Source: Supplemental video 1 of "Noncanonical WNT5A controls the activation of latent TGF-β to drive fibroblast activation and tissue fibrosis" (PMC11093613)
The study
The authors examine what WNT5A, a secreted noncanonical WNT ligand, does to human dermal fibroblasts and in mouse models of fibrosis, and which signalling pathways are involved, including JNK and ROCK.

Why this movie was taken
To look at the cytoskeleton early after WNT5A. Cultured human dermal fibroblasts were imaged live on a spinning disk microscope before and after adding recombinant WNT5A; this file appears to be the WNT5A-only condition, without JNK or ROCK inhibitor. Part of one cell is shown in four panels, left to right: F-actin (red), vimentin filaments (green), microtubules (cyan; called blue in the caption), and the merge. Dashed yellow and white lines follow the cell edge; what each colour of line stands for is not stated. The printed clock reads 21 min in the first usable frame and 81 min in the last. The frame interval and the clock time at which WNT5A was added are not given. Scale bar 10 µm.

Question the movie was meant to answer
Do F-actin, vimentin filaments, microtubules and the cell outline change over time around WNT5A addition, and if so where in the cell?

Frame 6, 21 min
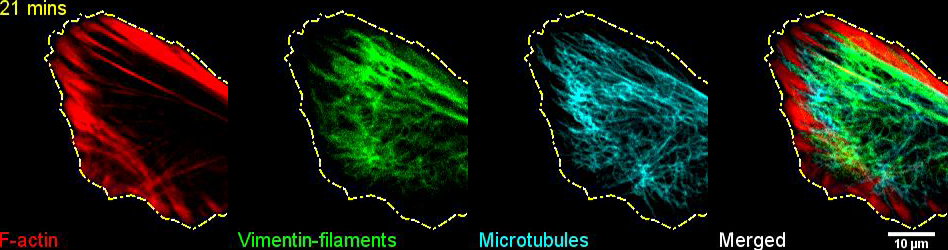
This is one end of an unstimulated dermal fibroblast, as the opening title says, the cell that builds and pulls on skin collagen matrix, with its three filament systems labelled. F-actin with myosin II generates tension and, in fibroblasts generally, transmits it through focal adhesions. Vimentin forms a long-lived, stretch-resistant network, while dynamic microtubules carry cargo and help position vimentin. The systems are coupled: microtubule motors tend to spread vimentin outward, while actin flow tends to push it inward. WNT5A can act through ROCK, which raises myosin contractility, and JNK, which influences cytoskeletal and adhesion proteins, so the experiment asks whether the ligand reorganises this balance within about an hour.

Before any ligand the cell is well spread and probably under tension. It has gathered F-actin into a thick cable along its straight flank, wedges along the broad margin and a thick oblique bundle running from those wedges behind the lower part of the margin; the interior between flank and bundle holds few fibres. Vimentin fills the interior as a mesh but stops short of the actin-rich rim, drawing into denser strands beside the flank cable, as if aligned by it. Microtubules form a full lattice across the interior, interweave with vimentin and slightly outreach it toward the margin. This is an untreated reference, and the printed 21 min is best read as time before stimulation.

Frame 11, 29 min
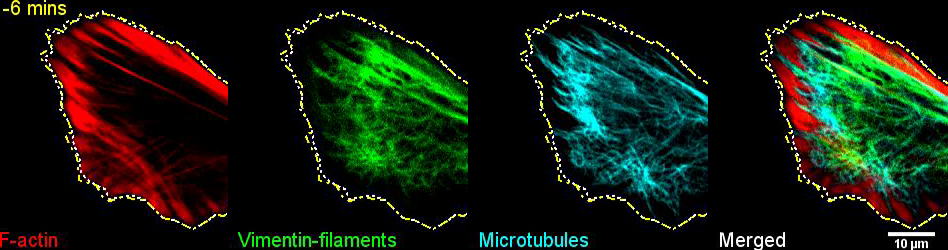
The unstimulated fibroblast is moving its microtubules from the interior to the periphery. The printed clock passes from 12 to −9 and now reads −6 min, so it is counting down, probably to WNT5A addition; the change over these 15 minutes is spontaneous.

Microtubules turn over fastest. The interior lattice loses about a third of its signal, while the band behind the actin-rich margin gains about 15% and the lower cluster more, so the total hardly changes: this is redistribution rather than net loss. The band becomes denser and more continuous, with short spikes pointing toward the edge, and a curled loop in the interior fades within about 9 to 12 minutes. Such regrouping fits growing microtubules meeting dense actin and being buckled or swept back by its inward flow, although a small change of focal plane could also remove the loop.

The F-actin flank cable, margin wedges and oblique bundle keep their places, suggesting a steady tension balance. The vimentin mesh keeps its front behind the margin too, though its texture creeps inward by a few tenths of a micrometre. The outlines separate by less than a micrometre along the broad margin and about a micrometre at the pointed corner, so the cell makes small local edge adjustments without clear net spreading or retraction.

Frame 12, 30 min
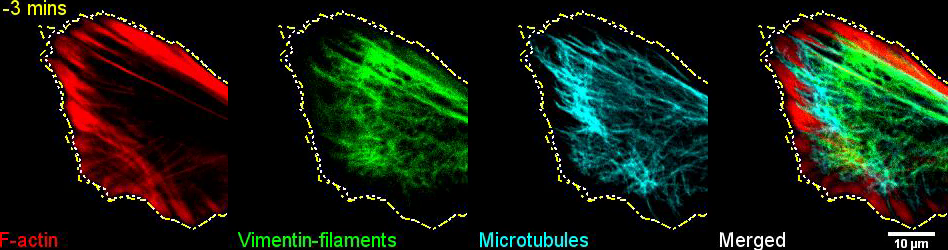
The fibroblast is still in its pre-WNT5A baseline, remodelling microtubules inside a nearly unchanged tension framework. In the three minutes to −3 min on the printed clock, the dense microtubule band behind the actin-rich margin persists, while the fine interior lattice rearranges. A small loop near the broad margin is lost, and a short bright segment appears in the interior, roughly parallel to the flank cable. Microtubules in cells generally grow several micrometres per minute and can shrink faster, so individual polymers could be replaced between these frames while the band endures. That persistence fits a standing site where microtubules gather against dense actin, rather than a passing cluster.

The F-actin flank cable and margin bundles hold their positions, as does the vimentin mesh, which probably exchanges subunits much more slowly. The edge is not still everywhere: the pointed corner puts out fine spikes reaching about 2 µm beyond its starting outline, while the broad margin stays within about 0.6 µm. The corner is therefore protrusive without any ligand. A later WNT5A response must exceed both this microtubule turnover and this corner activity.

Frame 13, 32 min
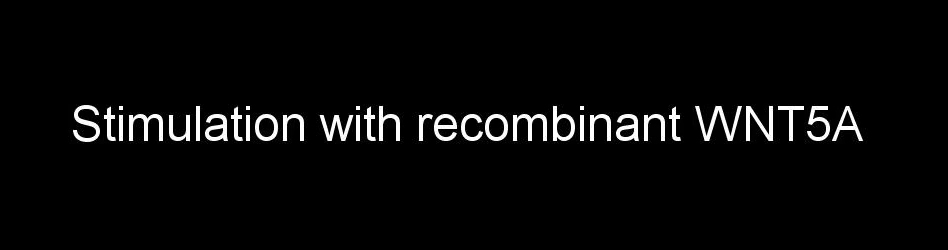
The fibroblast now receives recombinant WNT5A: the title card marks the stimulation but shows no cell, so no cytoskeletal response can be read here. Its place straight after −3 min confirms that the clock was counting down to addition, and that the earlier frames, with steady F-actin and vimentin but restless microtubules, are an untreated baseline.

In other cells, WNT5A binds Frizzled receptors, often with the co-receptor ROR2, and acts through Dishevelled on Rho-family GTPases within minutes. RhoA then activates ROCK, which raises myosin II activity and stabilises actin filaments, while Rac can feed into JNK. Such signalling needs no new transcription, so a response could begin early. If ROCK dominates here, F-actin bundles should probably thicken or the edge pull in, perhaps carrying vimentin and microtubules with them. Adding liquid can itself disturb a cell or shift focus, so a sustained, directional change would be the more convincing response.

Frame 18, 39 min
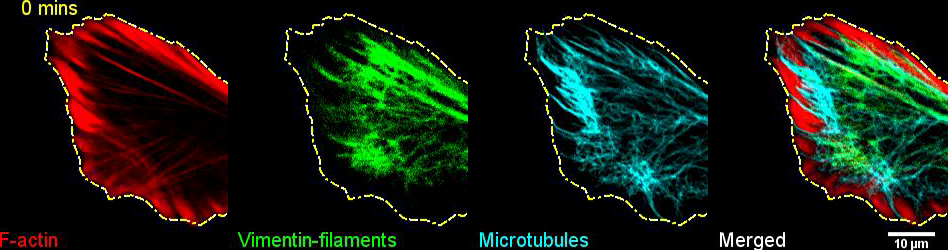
The fibroblast is at time zero of WNT5A treatment, the starting point for measuring a response, but it is not simply a continuation of −3 min. The yellow and white outlines coincide again, so the reference edge has been reset here; their later separation should report movement from this moment.

The F-actin flank cable and margin wedges remain, but the thick oblique bundle behind the lower broad margin has faded by roughly a fifth and is replaced by thinner fibres fanning inward. Vimentin appears in sharper contrast, its fine outer haze lost and its lower patch and flank strands brighter. The dense microtubule band keeps its place behind the wedges, tighter and with longer spikes between them, as if microtubules enter gaps where actin is less dense. All three systems differ across this step far more than across any other three minutes, even more than across 18 minutes of baseline. A pause for adding the ligand, a slightly different focal plane or new display settings could explain that as well as biology, since signalling has had no time to act by the clock. Absolute comparisons across this step are therefore unsafe, and the response is best measured from here.

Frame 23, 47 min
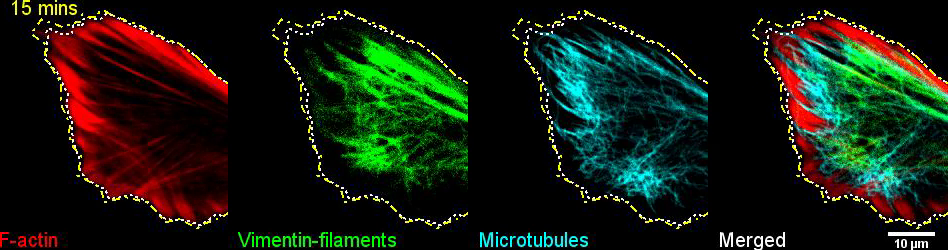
In the first 15 minutes after WNT5A, the fibroblast extends its edge slightly while its microtubules thin. The white outline stays put and yellow moves, so white is the starting edge. Yellow lies about 0.7 µm outside it along the upper broad margin, and the pointed corner sends out a spike of nearly 5 µm at 9 minutes, settling near 3 µm by 15; the visible end of the cell covers about 3% more area. Faint F-actin enters the corner, which fits actin assembly pushing the membrane, perhaps through Rac, though this corner already spiked before treatment.

Microtubules lose about a tenth of their total signal, mostly from the interior, which drops by nearly a third, continuing a decline that began in the baseline. The dense band behind the margin keeps most of its mass but loosens from a compact core into a more open mesh, and thin filaments run along the very edge between 3 and 12 minutes. Shortening of interior polymers or a changed actin flow could do this; label fading alone would dim all regions alike.

The F-actin cables and the vimentin mesh largely keep the layout of time zero, with no sign yet of ROCK-driven retraction.

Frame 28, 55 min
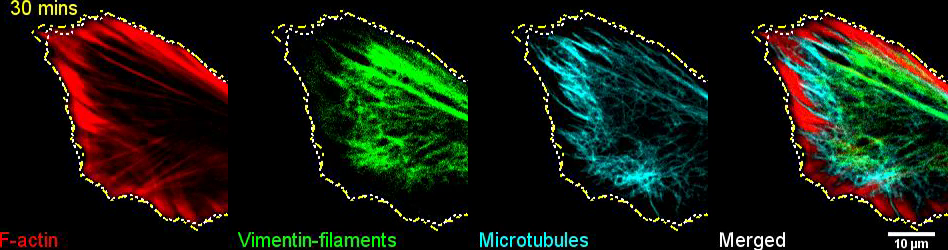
About 30 minutes after WNT5A, the fibroblast is reorganising microtubules around its periphery while part of its margin stops advancing and turns back. The microtubule cluster near the lower margin spreads sideways into a flatter strip, and an oblique bundle running from it into the interior breaks up over the first several minutes. The band behind the F-actin wedges loses a further tenth of its signal, and together band and strip form a nearly continuous arc around a sparse interior of thin, curling filaments. Growing ends that stall and bend at dense actin, while interior polymers shorten, could produce this.

Vimentin thins by about a sixth just behind the lower broad margin as its compact patch there opens into a broader mesh, close to the spreading microtubules, perhaps because the two are linked by motors or because both are carried by actin.

F-actin cables and wedges barely change, with only a hint of more distinct fibres in the lower interior. The corner protrusion persists about 3 µm beyond its starting edge, but the lower broad margin, slightly outside its start at 15 minutes, now lies about 0.4 µm inside it. That is a small local withdrawal; no general retraction is visible.

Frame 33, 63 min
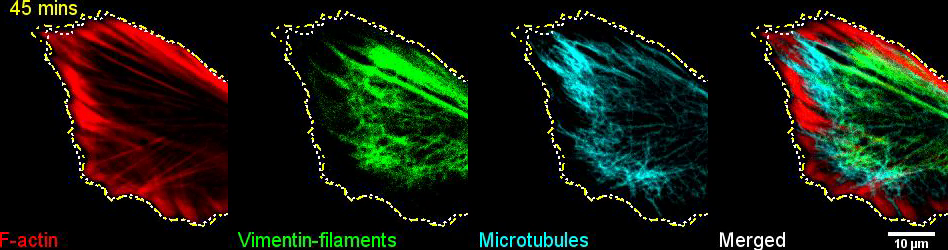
The fibroblast is building F-actin fibres through its interior 45 minutes after WNT5A, as vimentin draws back from its broad margin. Fibres fanning inward from the wedges and lower margin become more numerous and distinct, and one begins to extend as a long strand from the lowest wedge. A measure of fibre content there is about 20% above its 15-minute level, without a matching gain in overall sharpness, so this is probably bundling rather than focus. The timing suits Rho signalling: in dental papilla cells, WNT5A raises RhoA activity from 15 minutes and myosin light-chain phosphorylation by 30 (PMC3700942), though neither is reported here.

The vimentin front behind the lower broad margin recedes by about 1.3 µm in 15 minutes while total vimentin is unchanged, so the mesh is displaced rather than lost. Actin flow pulling on coupled vimentin is a likely cause. Toward the pointed corner, vimentin ends in clearer tapered strands.

Microtubules meanwhile refill part of their arc: a looped mesh fills the gap between the band behind the wedges and the lower strip, whose core loosens into inward branches. The interior stays sparse. The corner extension holds and edge spikes come and go, while the lower broad margin remains a few tenths of a micrometre inside its start.

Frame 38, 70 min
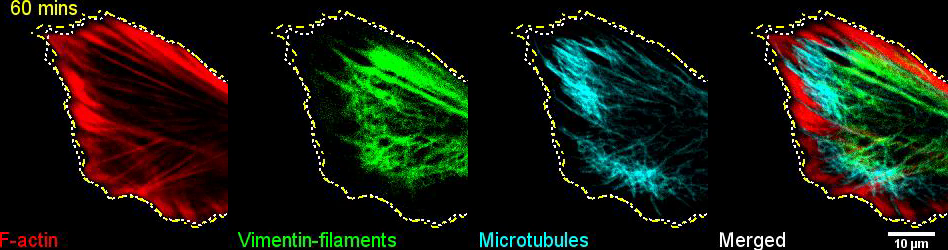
The fibroblast strengthens its interior F-actin and splits its peripheral microtubule arc into two arrays, 60 minutes after WNT5A. The long fibre from the lowest wedge becomes a continuous strand into the interior, joined by bundles fanning in from the lower margin. Fibre content there rises a further fifth in 15 minutes, to about 45% above its 15-minute level. This is what stress-fibre assembly would look like, and it could follow RhoA and ROCK activity, which the movie does not report.

Along the same line, the looped microtubule mesh that bridged the upper band and lower strip thins within about 6 minutes and loses a third of its signal. A gap opens while the upper band keeps a dense, inward-pointing tail and both main clusters hold their mass. Microtubules probably shorten in the bridge faster than they regrow, or are swept aside; the new actin bundles there may make refilling harder. Label fading would not spare the clusters so selectively.

Vimentin remains continuous across this level, with thicker-looking strands and clearer openings, but its front near the lower margin creeps inward again and now lies about 2.3 µm behind its position at time zero. The corner extension remains, while the lower broad margin lies about 0.7 µm inside its start, a small local retraction alongside the growing fibres.

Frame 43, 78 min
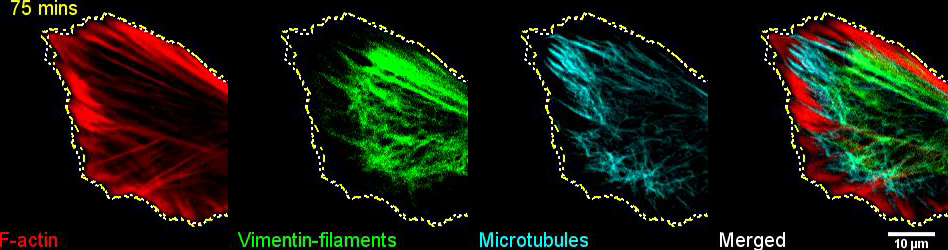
The fibroblast loses microtubules from the dense clusters it had kept until now, 75 minutes after WNT5A. Since 60 minutes the upper band behind the F-actin wedges falls by about a quarter and becomes separate streaks pointing toward the margin, while the lower cluster falls by over a third and opens into loops and short branches. Thin filaments reach into the gap between them at about 66 to 69 minutes but do not rebuild a dense bridge. Microtubules probably shorten faster than they regrow. Because both clusters dim together in this interval, fading of the tubulin label could contribute, although F-actin and vimentin signals stay level.

The interior F-actin fibres built over the previous half hour hold, so the cell now keeps a fuller set of bundles with fewer microtubules around them. In other cells, microtubule loss releases GEF-H1, which activates RhoA (PMC7399486), so the two could be linked here. Vimentin stays in its withdrawn position.

The corner protrusion shortens within about 3 minutes and then stays near 2 µm, while the lower broad margin lies up to 0.8 µm inside its starting edge, and the area, once about 3% above its start, is now about 1% below. Modest contractile pull fits this, but it is not a general collapse.

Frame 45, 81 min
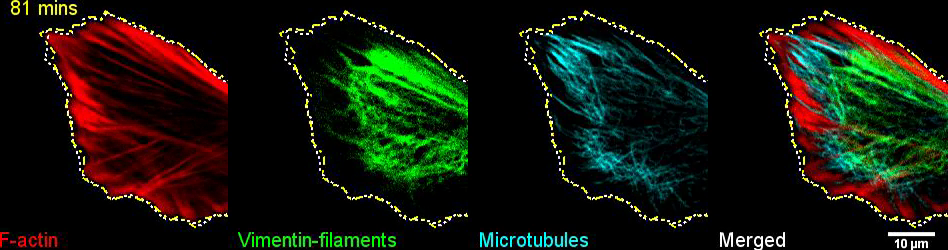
The fibroblast has its sparsest microtubules of the hour, 81 minutes after WNT5A, even as some regather locally. Over 6 minutes the thin branches at the upper end of the lower cluster fill into a thicker oblique band behind the margin, while its star-like inner part loosens and the cluster as a whole loses another sixth. Filaments in the upper array converge more sharply into an inward tail, narrowing the gap without closing it. Regrowth beside dense actin with more shortening elsewhere could produce this. Total microtubule signal is now about half that at time zero, though it had been level through the baseline; some label fading cannot be excluded.

The interior F-actin fibres persist and are at their most distinct, running inward from the wedges and lower margin. Vimentin holds its withdrawn front, about 2.6 µm behind its time-zero position near the lower margin. The corner keeps a small tip of about 2 µm, while margin below it and part of the lower broad margin lie about 0.3 µm inside their start.

Over the hour the cell has therefore shifted toward more actin bundles, fewer microtubules and a drawn-back vimentin mesh with only slight edge retraction. That fits raised contractility, but without an untreated cell over the same period the movie cannot assign it to WNT5A.

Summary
A dermal fibroblast balances actomyosin tension, a stretch-resistant vimentin mesh and fast-turning microtubules, coupled by motors and actin flow. Before WNT5A (−21 to −3 min, labelled unstimulated), it kept its F-actin and vimentin layout while microtubules moved from the interior to a band behind the margin without net loss; its pointed corner already spiked. All three systems look different at time zero, probably from a pause, focus or display change, so the response is measured from there.

After addition the edge first advanced slightly, with a corner protrusion of about 3 µm. Microtubules then thinned in steps: the interior mainly by 30 min, the bridge between upper and lower arrays at 45–60 min, and both arrays at 60–81 min, leaving about half the starting signal. Interior F-actin fibres increased from about 30 min to a plateau near 60 min. The vimentin front behind the lower broad margin withdrew about 2.6 µm by 81 min while total vimentin stayed level. The corner shrank after 60 min. WNT5A can act through RhoA–ROCK and JNK, but no such activity is reported here.

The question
Yes, all change, with places. Microtubules decline in the interior first, then at the periphery. F-actin gains fibres fanning inward from the wedges and lower margin, by roughly 45–50% on a fibre measure from 15 to 81 min, while the main cables stay. Vimentin withdraws from the broad margin. The outline advances at the corner and upper margin (about 3% more area at 9–15 min), then the lower margin retracts by up to 0.8 µm (area about 1% below start at 63–75 min). This fits a modest, local contraction. The movie alone does not show that WNT5A causes it: it is one cell without a vehicle control, interior microtubule loss began beforehand, and vimentin texture was already creeping inward at a similar slow rate, although its front held.

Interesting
First, microtubule loss is regional: until 60 min the interior and bridge thin while the main clusters largely hold. This could mean local destabilisation or selective survival near dense actin. I am fairly sure it is more than bleaching up to 60 min, since the baseline total was level and a companion recording of another fibroblast, whose treatment I cannot identify, kept its tubulin signal over a similar period; later, fading may contribute. Tracking EB1-labelled growing ends with vehicle controls would test it.

Second, actin fibres grow as microtubules decline. In other cells, microtubule disassembly releases GEF-H1 and activates RhoA (PMC7399486), and WNT5A raises RhoA activity from 15 min and myosin phosphorylation by 30 min in dental papilla cells (PMC3700942). My confidence in the link here is low to moderate. A RhoA biosensor with GEF-H1 knockdown or ROCK inhibition would separate the routes.

Third, vimentin retreats without being lost. In osteosarcoma cells, contractile actin arcs carry vimentin inward through plectin (PMC5358333), so actin flow is a likely driver, helped by losing the microtubules that spread it outward. The retreat is clear; the driver is a guess. Imaging plectin-depleted fibroblasts, or blocking myosin II after WNT5A, would test it.

